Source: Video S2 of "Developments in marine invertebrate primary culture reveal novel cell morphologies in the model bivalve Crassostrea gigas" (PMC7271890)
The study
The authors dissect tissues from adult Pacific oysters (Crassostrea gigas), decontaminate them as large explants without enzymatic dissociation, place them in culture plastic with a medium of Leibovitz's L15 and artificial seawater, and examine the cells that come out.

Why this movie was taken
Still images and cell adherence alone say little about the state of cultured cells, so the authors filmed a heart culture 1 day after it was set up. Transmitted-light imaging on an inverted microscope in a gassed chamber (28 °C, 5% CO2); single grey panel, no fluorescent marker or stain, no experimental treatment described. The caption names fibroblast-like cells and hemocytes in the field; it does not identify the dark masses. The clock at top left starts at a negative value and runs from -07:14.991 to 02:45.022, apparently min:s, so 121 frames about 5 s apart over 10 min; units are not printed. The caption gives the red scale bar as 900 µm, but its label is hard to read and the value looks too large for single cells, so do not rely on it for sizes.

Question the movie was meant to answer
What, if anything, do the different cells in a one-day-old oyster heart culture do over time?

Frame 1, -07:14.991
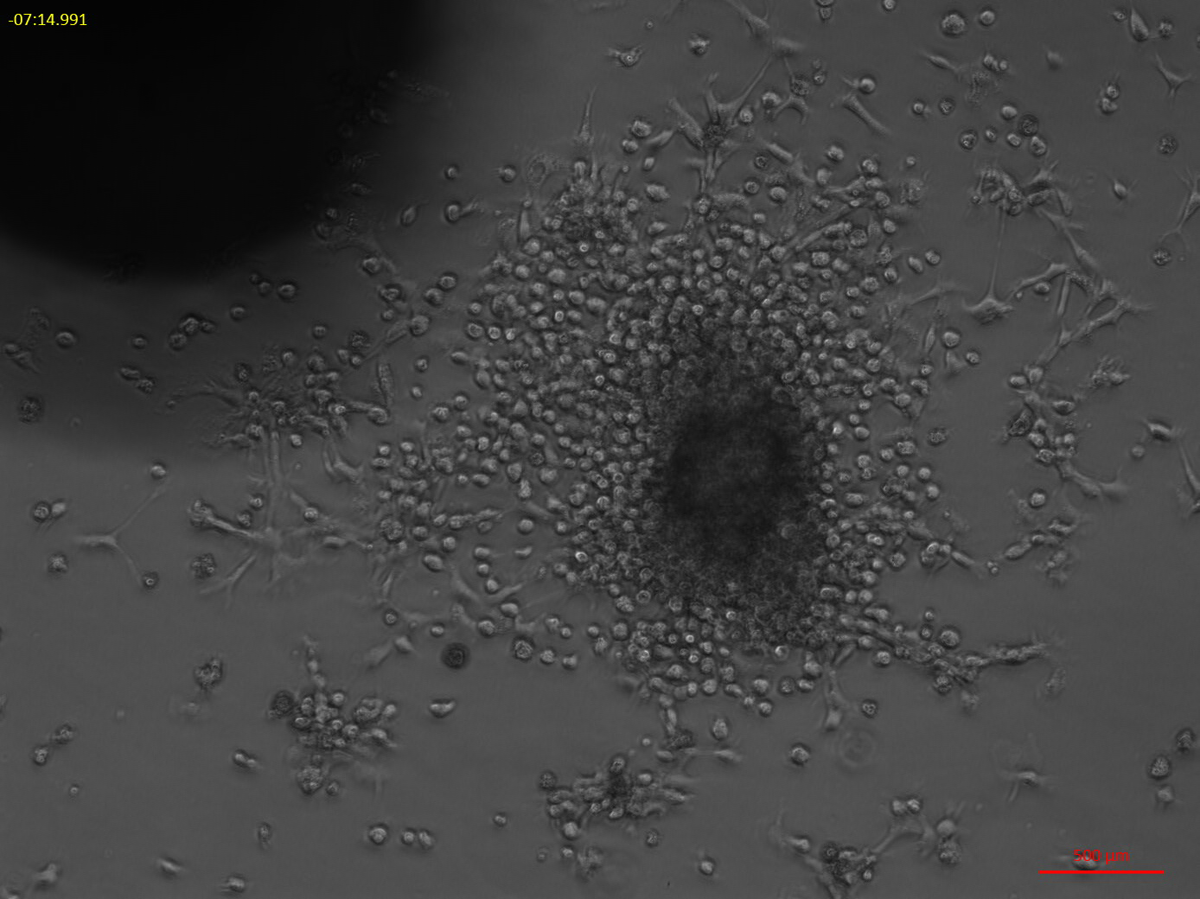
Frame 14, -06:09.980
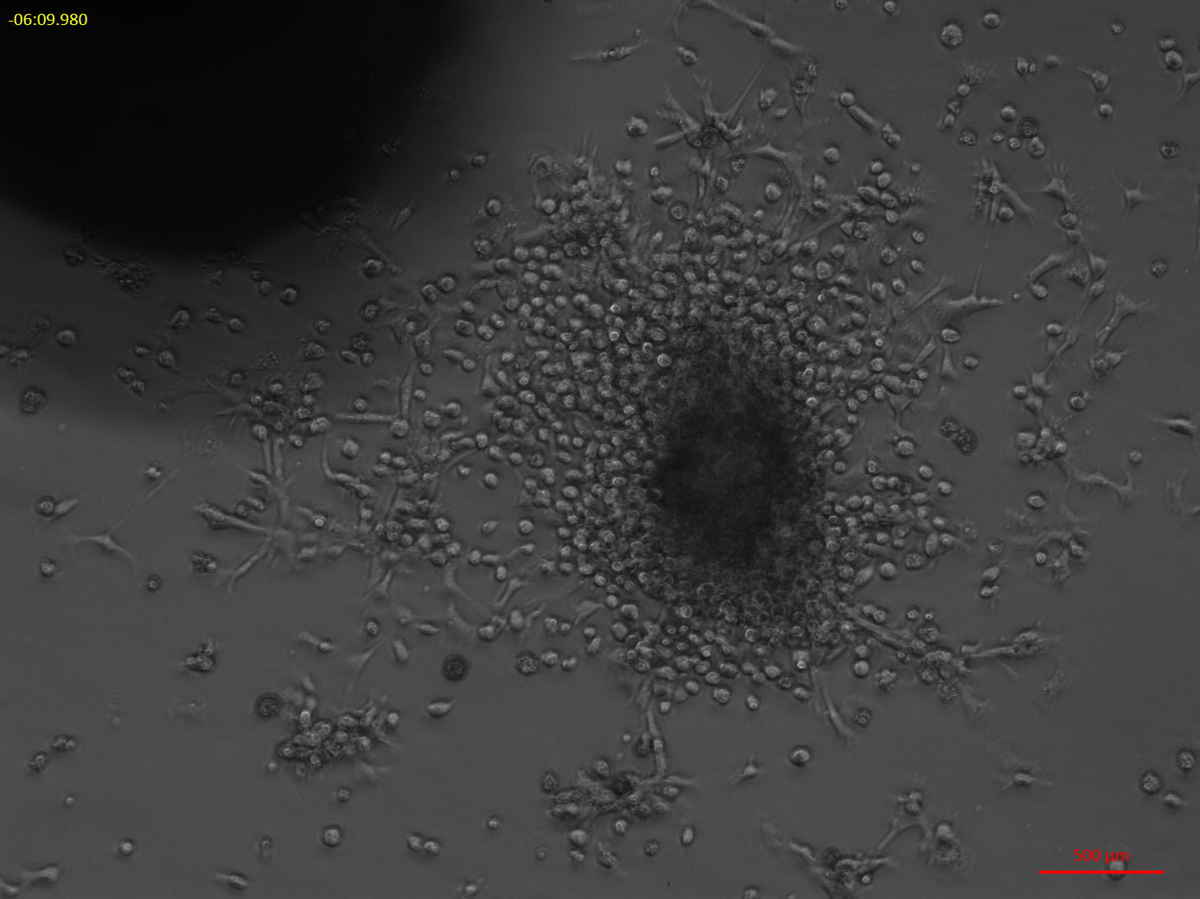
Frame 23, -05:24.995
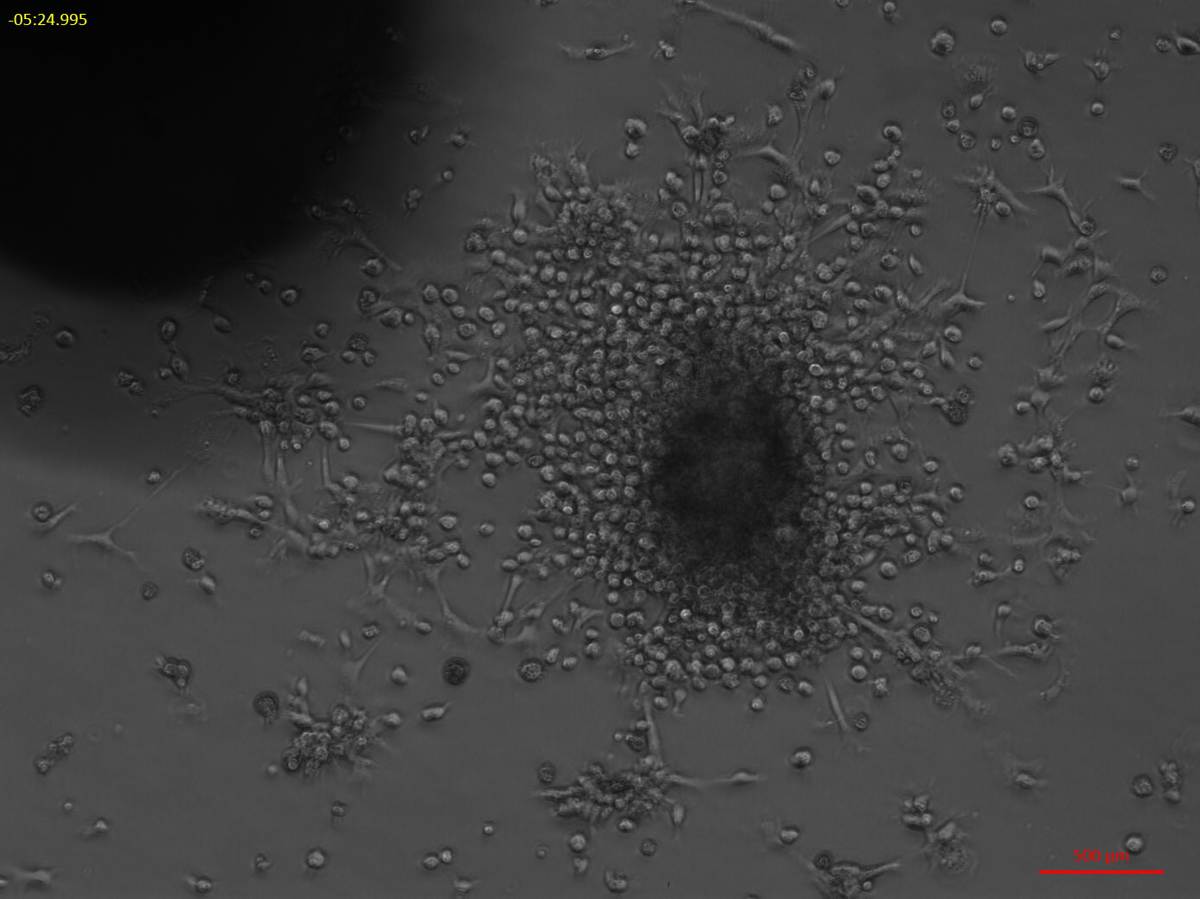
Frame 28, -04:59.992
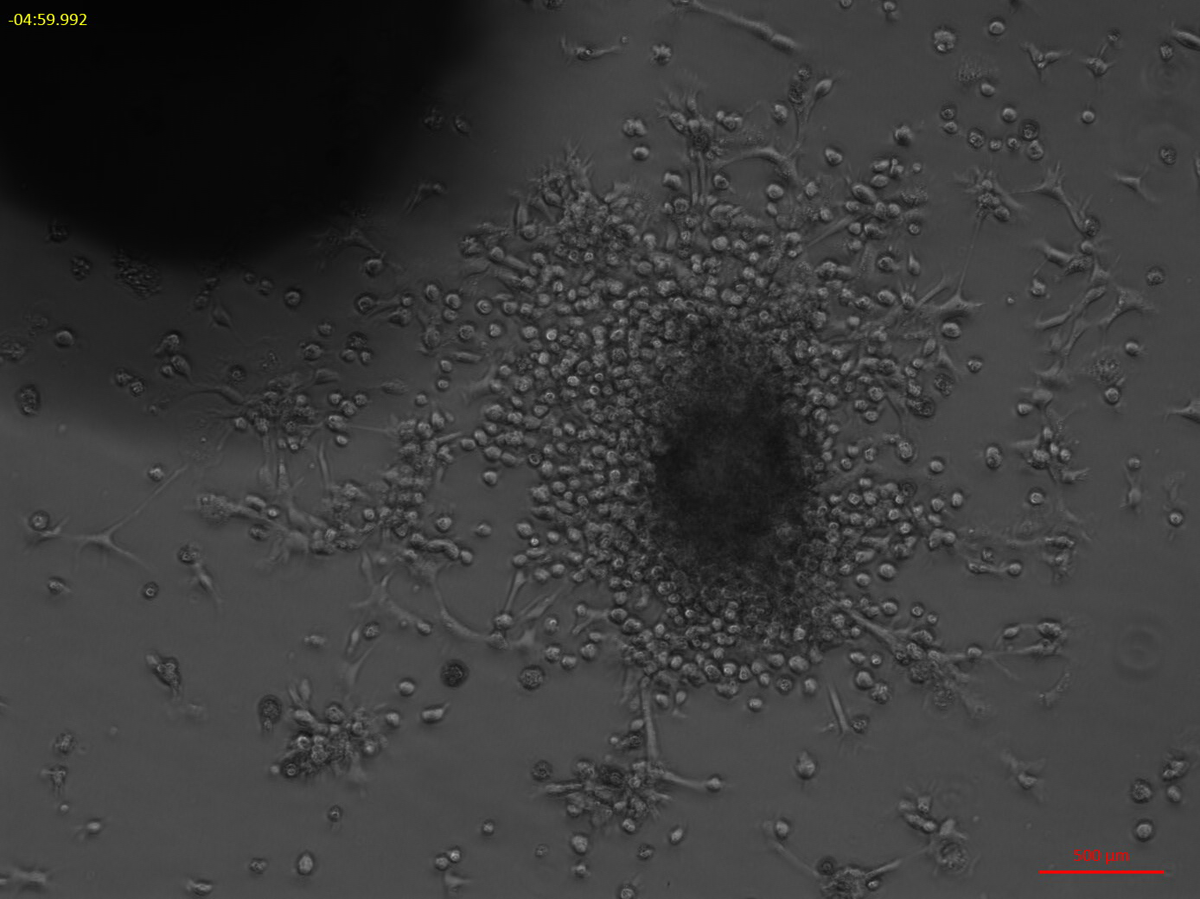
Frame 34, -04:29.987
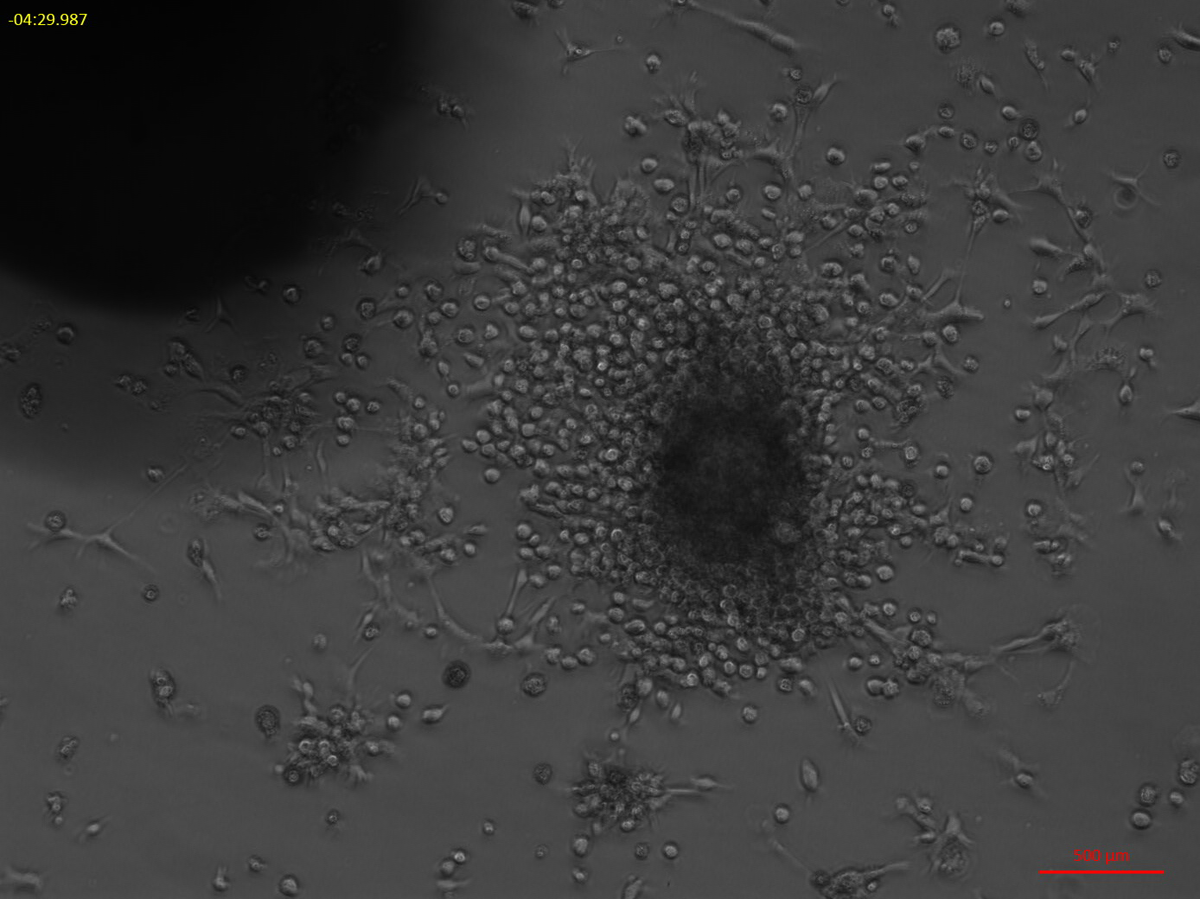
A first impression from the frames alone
The remodelling looks too fast for a min:s clock, so the cells themselves suggest the movie may last hours. The frames show links forming and breaking, whole clusters gathering and opening, and outer rounded cells moving more than two diameters between frames 1 and 14. If the clock is min:s, all of this happens in about ten minutes. Fibroblast-like spreading and network remodelling usually take tens of minutes to hours. Hemocytes move faster, but repeated assembly and disassembly of multicellular links within minutes would be remarkable. The digits roll over at 60, which fits h:min with decimal minutes as well as min:s. If the units are longer, the explant swings recur about hourly and are not single heartbeats, and every rate in the notes changes. If min:s is right, these oyster cells are unusually quick. Either answer matters.

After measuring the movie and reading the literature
Falling cells show oyster film lasts minutes
A film of oyster heart cells looked too fast for its printed clock, but loose cells drifting and settling in three measured tracks moved too smoothly for a film lasting hours, so the clock most likely does count minutes and seconds.

The reader felt that this one-day oyster heart culture changes too much for ten minutes and suggested that the clock counts hours. No metadata could be read and nothing refilmed, so I tested the clock by physics.

The changes are real but overstated. Three of three links examined came apart: a loop by about frame 12, a strand between frames 28 and 30 and a V-shaped link by frame 98. That last link had held for at least 31 frames, and a neighbouring process for 30, so links are not all short-lived. Of 168 outer cells followed from frame 1 to 14, three moved more than two diameters; the median moved about half of one. The stage hardly moved.

Four loose cells drift through the field out of focus. Two of the four shrink and sharpen into ordinary cells, which I read as cells sinking onto the dish. Stokes sinking should be 3 to 28 um in five seconds but hundreds of um in five minutes (density assumed), so on an hours clock they should land between frames.

Three tracks allow a second test: a free cell cannot jitter less than thermal motion allows. In three of three, none of 20,000 simulations at five-minute spacing was as smooth as the real path. Together the tracks put the interval below 8 to 35 seconds at 99% confidence, or 48 with a thicker medium. That rejects the hours reading but does not itself single out five seconds; the printed clock and the caption's 'real time' supply the rest.

Some measurements fit less well. Track A is rougher than five-second diffusion alone, and so is C at the largest pixel size; tracking error or flow could explain this, untested. Track D was too poor to use. The pixel size is inferred: the bar reads 500 um and the caption 900 um, both impossible for cells of 5 to 15 um. The paper's heart-culture stills have 50 or 100 um bars that suit such cells.

With the clock accepted, the median crawl is about 4 um/min, ordinary for blood cells by established knowledge, though I found no published oyster value to compare. Explant jerks recurring about every 11 frames are about 56 s apart or an aliased faster beat. Whether links break by cell action or explant tugging, and which cells form them, is untested.

The paper already calls the cells highly active, and bivalve blood-cell crawling is known. The hours reading fails; little remains new.

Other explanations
(a) h:min clock, 5-min frames, 10 h: about 0.01. For: fibroblast-like remodelling usually takes longer; digits roll at 60; interval regularity does not decide. Against: tests 1 and 2.
(b) Another interval of seconds to tens of seconds, clock misprinted: about 0.04. Jitter allows up to 8-48 s depending on scale and viscosity; the clock and the caption 'Real time' argue against.
(c) Drifting rings are tethered or crawling, so diffusion and sinking do not apply: counted inside the uncertainty, low. Against: A and B cross or pass attached cells while defocused and then sharpen; C and D move about 40-55 px per frame, over ten times the median attached step of 1.4 px. Not excluded individually.
(d) Fast remodelling is tugging by the explant: untested per link. Stage drift is excluded. Explant excursions recur about every 11 frames (13, 24, 34, 45, 57, 68, 79, 92, 103), about 56 s on this clock; aliasing of a faster beat is not excluded.

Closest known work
Nearest opened: PMC7271890 (source; same movie, 'highly active', 'real time' clock; no rates found). What is left as new is only the check of the clock by settling cells.
PMC9024128 (review, opened by keyword): amoeboid locomotion of oyster granulocytes, hyalinocytes in aggregation; cites Le Foll et al. 2010 single-cell time-lapse motility of Mytilus hemocytes (not read, not found). Same kind of cell crawling; no heart network.
PMC13578407 (Ostrea edulis explants, opened by keyword): networks, aggregates and time-lapse in heart culture; other species, no minute-scale link timing in passages read.
PMC9294365 (C. gigas hemocytes, opened by keyword): sizes 5-15 um, migration-active cells; no crawl speeds in passages read.

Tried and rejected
Interval jitter as a unit test: not decisive. Explant swing period as a clock: may be aliased. Radial-symmetry tracker on C and D: jumped between rings. Template matching on A drifted. Event D: too short and noisy for the noise test. Video S1: no clock or cells. Short link lifetime as a general rule: contradicted by a link of at least 31 frames and a process of at least 30 frames. Published oyster hemocyte speeds: none found in usable form.

